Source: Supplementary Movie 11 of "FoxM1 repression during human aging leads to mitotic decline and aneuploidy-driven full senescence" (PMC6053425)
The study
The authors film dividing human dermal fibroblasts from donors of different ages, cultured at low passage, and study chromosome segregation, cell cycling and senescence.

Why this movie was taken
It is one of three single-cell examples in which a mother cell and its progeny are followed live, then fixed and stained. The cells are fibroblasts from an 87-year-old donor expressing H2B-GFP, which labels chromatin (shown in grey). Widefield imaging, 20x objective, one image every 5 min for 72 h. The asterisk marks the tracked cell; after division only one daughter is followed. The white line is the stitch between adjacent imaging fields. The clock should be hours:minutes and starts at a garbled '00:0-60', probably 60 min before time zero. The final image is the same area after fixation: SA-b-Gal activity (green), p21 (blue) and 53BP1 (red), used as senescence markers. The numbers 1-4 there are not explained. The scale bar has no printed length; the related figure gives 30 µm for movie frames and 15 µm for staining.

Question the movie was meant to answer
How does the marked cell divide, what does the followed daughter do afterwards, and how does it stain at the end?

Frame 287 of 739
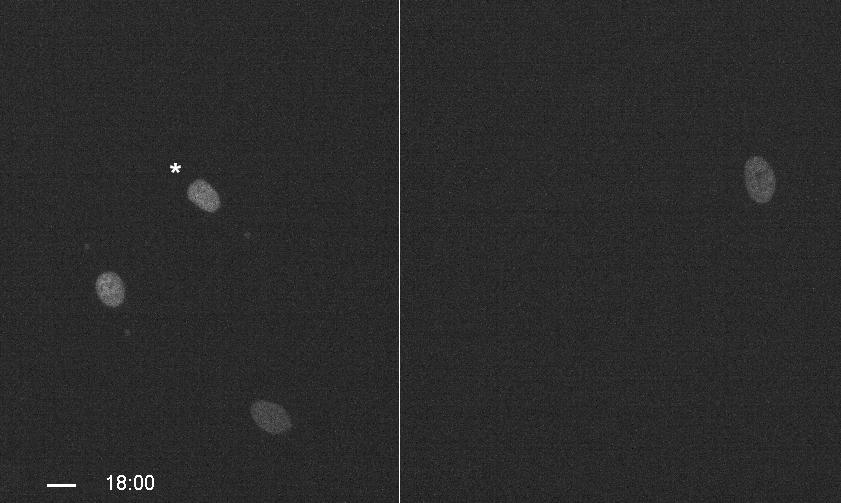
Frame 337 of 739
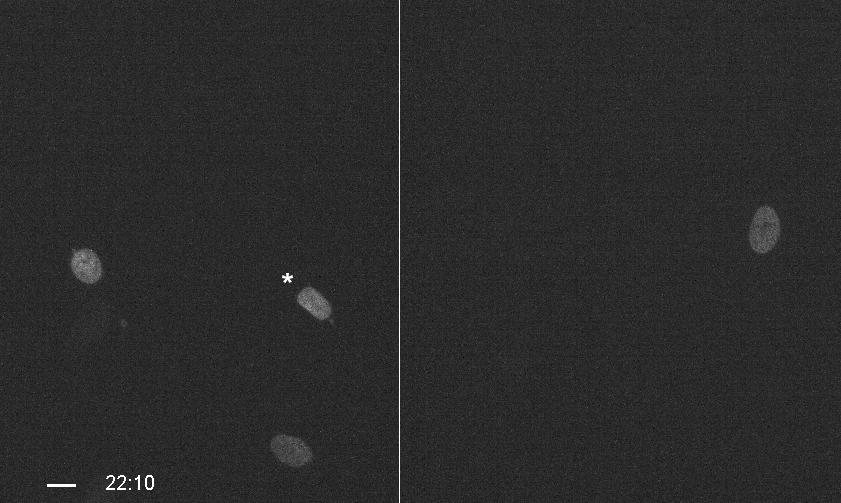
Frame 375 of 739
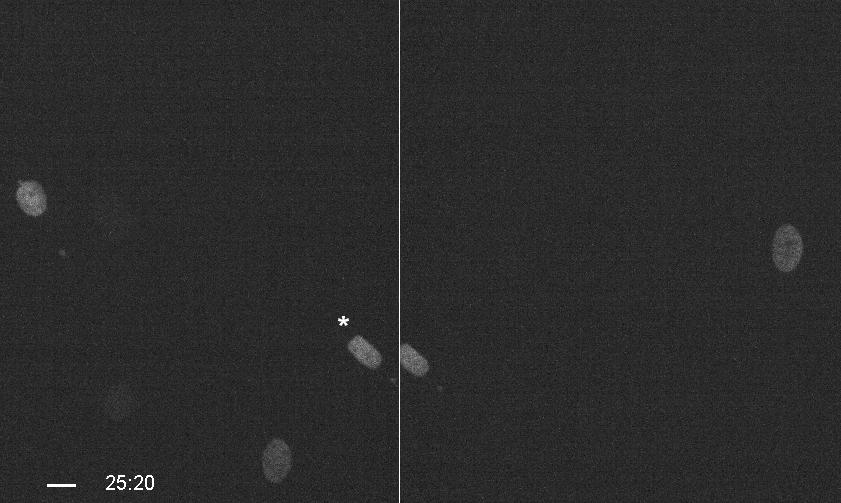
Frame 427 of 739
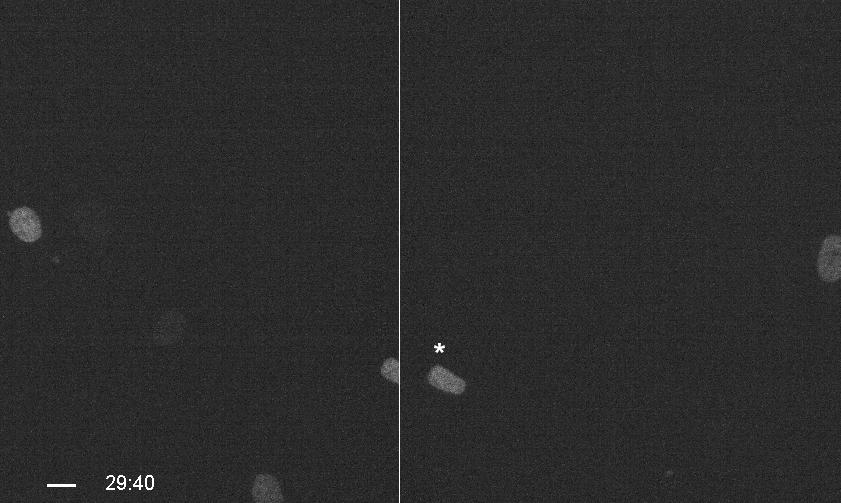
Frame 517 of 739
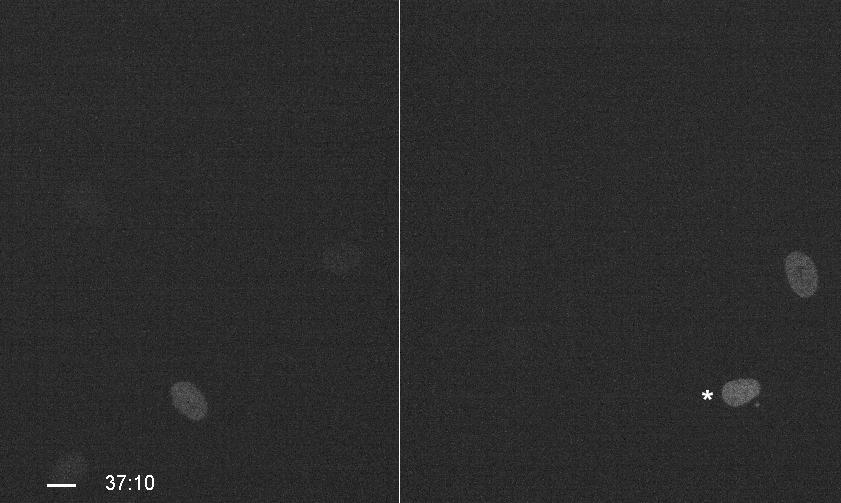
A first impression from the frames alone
A micronucleus moves more than five nuclear lengths from its nucleus and is later rejoined. Seen: between 25:20 and 29:30 the body moves steadily away while the nucleus barely advances. The nuclear long axis keeps pointing toward the body, then the gap closes to near contact by 34:30. Established: micronuclei are usually scored close to the main nucleus in fixed cells. Inference: the body rides in an extending process, uncoupled from the forces hauling the nucleus. A fixed snapshot at 29:30 would probably have assigned this body to another cell or called it debris, so nucleus-centred micronucleus counts in elongated fibroblasts may be too low.

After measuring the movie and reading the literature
Micronucleus travels six nuclear lengths, then is rejoined
In one fibroblast from an 87-year-old donor, a small body of stray chromatin moved almost six nuclear lengths away from the main nucleus over about four hours and the two later came back into contact, although whether one cell membrane enclosed both at that moment was not filmed.

This is one event: 1 of 3 extranuclear bodies, in 1 of 2 daughters of one division. The test that matters most, a cell outline during the excursion, does not exist in this movie, which shows only H2B-GFP.

What is seen is firm. The followed daughter of an 87-year-old donor's fibroblast carries a small chromatin body that mostly lies within about two nuclear lengths of the nucleus. Between 25 and 34 h it moves away until, at 29:10, the centres are 5.9 nuclear lengths apart. Tracks run from both ends agree to a third of a pixel. From frame 383 to 425 the dot's net move is 219 px and the nucleus's 26 px. No second dot persists near the track, and all positions come from one imaging field, so neither a swap nor the stitch explains it.

The line to the dot stays within 8 degrees of the nuclear long axis for most of the excursion. The dot then doubles back, the nucleus advances, and a nuclear jump of about 160 px in an hour closes the gap. They touch without lasting fusion; the body later separates again.

The best reading is that both lay in one long cell, with the body ahead and the nucleus lagging. That is inferred. For it: alignment, smooth departure and return to this nucleus. The cell is a long spindle at the end. Against it: the tails visible then, about 150 px (cropped) and 190 px, are shorter than the 254 px excursion; the nucleus ran 20-40 px to the side of the dot's path; and the dot's burst around 28:30 fits motor transport as well as flow. A GFP-dim neighbour could have carried it. The Fig. 7h panels could not be registered to the cell outline.

Fig. 7h arrows this micronucleus at 24:00 and 34:00, either side of the excursion, and I found no mention of the journey in the text or searched supplements. Other movies opened cannot test it; dot visibility in Movies 9 and 10 was not validated.

The counting concern is not itself new: one pipeline discards objects over 26 µm from a nucleus, about 10% of detections, as probable debris, and another scores inside a perinuclear ring. This body would have been excluded for about seven hours. Whether that matters in a population is untested; the first pipeline's assignments were 97% correct in its own cells. What remains new is the tracked departure and return, not found in nine searches. A cytoplasmic label in many migrating fibroblasts would decide it.

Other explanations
1. Motor transport along microtubules in an already extended process (about 20%). For: directional, a faster stretch, then reversal. Against: slow on average. Not excluded; it keeps the body in the same cell.
2. Body in another cell or a detached fragment during the excursion (about 12%). For: neighbours with faint or absent nuclear GFP exist in the fixed image, so an unseen cell could carry it; the final tails are shorter than the peak distance. Against: smooth departure, axis alignment, return to this nucleus and later closeness. Not excluded without a membrane label.
3. Two different dots, or debris (about 2%). Against: gap-free two-way track, no persistent competitor, similar brightness.
4. Stitch, drift or duplicate-frame artefact (<1%). Against: single field, no duplicates, and the neighbouring nucleus moved only about 10 px between frames 425 and 467 (partly cut by the edge at first).

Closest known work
Nearest opened: PMC12129451 (passages). RPE1 cells after Mps1 inhibition; micronuclei assigned to the nearest nucleus; objects over 40 px (26 µm) from any nuclear mask, about 10%, discarded as likely debris; proximity assignment 97% correct. Same: distant bodies are left out of counts, so the counting concern is not itself new. Differs: static images. What is left as new: one tracked departure to 5.9 nuclear lengths and return to contact.
PMC7072510 (opened, passages): scoring inside a ring round the nucleus; no motion in the passages read.
PMC7502055 (opened, passages) and PMC2851613 (opened, passages): long-term H2B-GFP HeLa imaging of micronucleus fate; nothing on displacement found with the words searched.
PMC9968706, PMC3206950: openings only.
Nine searches found no matching report. They cover titles and abstracts of open papers only; an unremarked example in another paper's movie would be missed.

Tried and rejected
The first trackers, with small search radii, broke at the faster steps between 411 and 415. A wider radius run from both ends gave one continuous track; consecutive decoded frames agree by eye. Rejected: stitch duplicate, two-dot swap, artefact. Withdrawn on rechecking: that the motion was 'steady'; that the nucleus followed nearly the same route (it ran 20-40 px to one side); that the body marks the nucleus's later route; that position varies with a migration cycle; that Movies 9 and 10 are true negatives. Not claimed: permanent rejoining, a motor, myosin or linker mechanism, or a measured counting bias.

